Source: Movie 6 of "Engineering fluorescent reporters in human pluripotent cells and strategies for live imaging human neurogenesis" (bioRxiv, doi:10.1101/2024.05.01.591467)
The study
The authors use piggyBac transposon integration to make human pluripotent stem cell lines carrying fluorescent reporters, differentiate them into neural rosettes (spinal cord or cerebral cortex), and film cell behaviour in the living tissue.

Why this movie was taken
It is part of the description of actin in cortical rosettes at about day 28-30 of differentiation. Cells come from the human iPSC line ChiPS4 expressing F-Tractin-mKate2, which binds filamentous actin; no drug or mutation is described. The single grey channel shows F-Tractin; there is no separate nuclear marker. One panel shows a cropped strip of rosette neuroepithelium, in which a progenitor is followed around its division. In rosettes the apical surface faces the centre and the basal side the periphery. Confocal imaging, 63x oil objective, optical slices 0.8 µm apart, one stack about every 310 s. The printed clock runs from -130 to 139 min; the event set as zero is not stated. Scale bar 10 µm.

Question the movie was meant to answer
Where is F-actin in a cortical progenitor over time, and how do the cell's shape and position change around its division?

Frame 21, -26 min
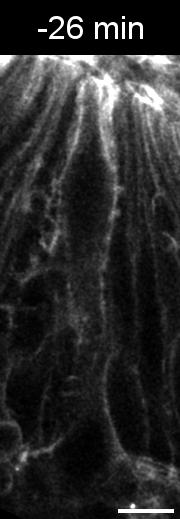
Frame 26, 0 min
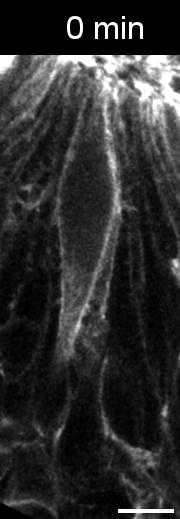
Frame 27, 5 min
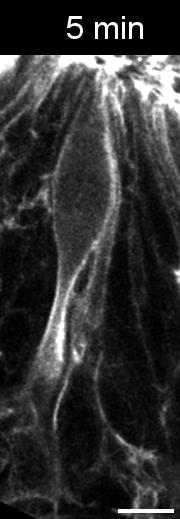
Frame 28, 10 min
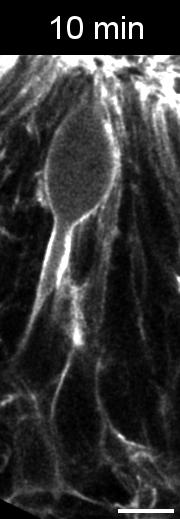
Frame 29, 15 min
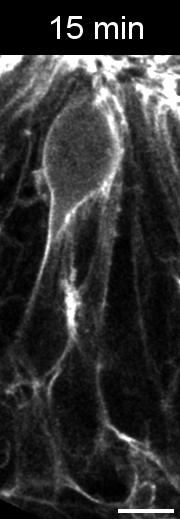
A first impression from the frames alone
Transient F-actin rim on the basal nuclear face just before probable envelope breakdown. Frames: a thin F-Tractin rim borders the basal edge of the dark ovoid at -11 min and, from the earlier notes, at -5 min. It is not distinct at -16 min and is gone at 0 min, when the interior turns grey. Knowledge: other human cells assemble perinuclear actin around prophase. Inference: in a long, thin progenitor such a shell might be polarised to the trailing side, to push or brace the nucleus or to act on envelope breakdown. It could also be the sharp edge between the nucleus and F-actin-rich basal cytoplasm, or a full shell whose sides merge visually with the cortex.

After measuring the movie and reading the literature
Actin rim under the nucleus before envelope breakdown
For about ten minutes before its nuclear envelope opens, one dividing human cortical progenitor (and a second in another movie) shows a thin line of an actin marker on the side of the nucleus facing away from the rosette centre; this is real, but the source paper already reports it, marking it with an arrowhead on what appears to be this same cell.

As a cortical progenitor enters mitosis its nucleus, dark in the F-Tractin channel, rounds up near the rosette centre. In the two frames before the nucleus fills with probe, a thin arc lines its basal edge. The first reader saw this correctly.

Not tested: there is no envelope marker, soluble control, 3D stack or perturbation. That the arc is actin on the envelope, and anything it does, is inferred.

The arc is more than an edge. At -11 and -5 min it reads 43 and 45 grey levels, against 14 and 17 in the nucleus and 32 and 35 in cytoplasm further basal, with a dip just below it. Its ridge score is 20.5 and 23.2, against 2.7 at -16 min and 6.7 at 0 min. Synthetic step edges reach 6.4 at most, and a rim of similar strength added at -16 or 0 min would have scored at least 17.8. A rim of half strength could be missed, and the nuclear edge is blurred at -16 min, so onset is uncertain. The interior rises from 17.6 to 31.0 between -5 and 0 min, so loss of the arc coincides with envelope opening to within one frame.

Movie 7 repeats it at -5 min clearly and at -10 min modestly; a lower line at 0 min there cannot be told from the cortex. Movie 8 is ambiguous and Movie 4 too coarse. That makes 1 of 3 other movies.

The best reading is a prophase perinuclear actin layer, which in other human cells forms outside the envelope through the LINC complex (PMC6634967; PMC7262599). The dip leaves room for a thin cytosol layer beside an organelle zone. Basal bias is weakly supported in one cell: my first apical test failed its control, and a second, chosen afterwards, makes an equally bright sharp apical rim unlikely but not a weaker or tilted one. Pushing gets no help: the basal nuclear edge moved about 2.2 µm basally from -11 to -5 min.

The source paper already contains the finding. Its text reports basal nuclear F-Tractin before breakdown as novel; Fig. 4E appears to show this division with an arrowhead on the rim, and 4F and 4G show two further cells. It suggests that the rim prevents basal chromosome displacement. In zebrafish retina actin lies basal to nuclei through interphase (PMC2791877), so that is not the same thing.

What I add is a measurement with controls. The result is real and already reported, so I score it low.

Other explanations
1. Plain edge between dark nucleus and brighter cytoplasm: about 3%. Synthetic steps reach at most 6.4 against 20.5 and 23.2, and a step gives no dip beyond. Sharpening halo: unlikely, Methods state a Gaussian blur.
2. Soluble probe excluded from a juxtanuclear organelle zone, leaving a thin cytosol layer: about 12%. The dip just basal of the rim fits it; the rim exceeding the more distal cytoplasm argues against it as the whole cause. Not testable without a soluble control.
3. Full perinuclear shell seen only at the basal pole: a variant of the best explanation, less favoured than a basal-biased layer after a check but not excluded.
4. A neighbour's membrane or a fold: about 5%. The arc follows the nuclear outline, shifts with it from y=216 to 228 and is gone at breakdown.
5. The rim pushes the nucleus apically: not supported. From -11 to -5 min the basal edge moved 12 px (2.2 µm) basally while neighbours beside the cell did not shift. One cell, one interval; swelling or focus change not excluded.

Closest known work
Nearest: source preprint 10.1101/2024.05.01.591467 (opened): same finding, apparently the same cell. Left as new: only the measurement.
PMC6634967 (Booth 2019; passages read): LINC-dependent acto-myosin on the cytoplasmic face of the envelope before breakdown; differs in cultured cells, not described as polarised in the passages read, and persists on remnants after breakdown.
PMC7262599 (Stiff 2020; passages read): late G2/prophase perinuclear actin ring in U2OS, LINC-dependent, positions centrosomes; no epithelium.
PMC13258745 (passages read): same network (PANEM) in several human lines, absent in HeLa; no neural progenitors in the passages read.
PMC2791877 (Norden 2009; passages read): F-actin and active myosin basal to nuclei in zebrafish retinal neuroepithelium; actin persists through interphase, so not a prophase-only rim.
PMC7028370 (starfish F-actin shell rupturing the envelope; not opened, abstract only).
Yanakieva 2019, cited by the source, was not retrieved, so not tested.

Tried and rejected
First search score (rim minus mean of flanks) gave nulls up to 16.3 in cytoplasm of other frames, so the stricter ridge score was used at the basal pole. Strict score at the apical pole failed its positive control; replaced there by the mean-flank score with injections, itself chosen after that failure. AIC favours the extra peak by 147 and 161 in frames 24 and 25 but also by 33, 34 and 70 in frames 22, 23 and 26, where the peak is small or very broad; AIC treats pixels as independent, so I do not rely on it. Other results against a clean story: Movie 7 ridge of 10.6 at -15 min and 25.5 at 0 min, Movie 7 nuclear null of 10.2. Counting in Movie 4 abandoned. Movie 8 ambiguous.

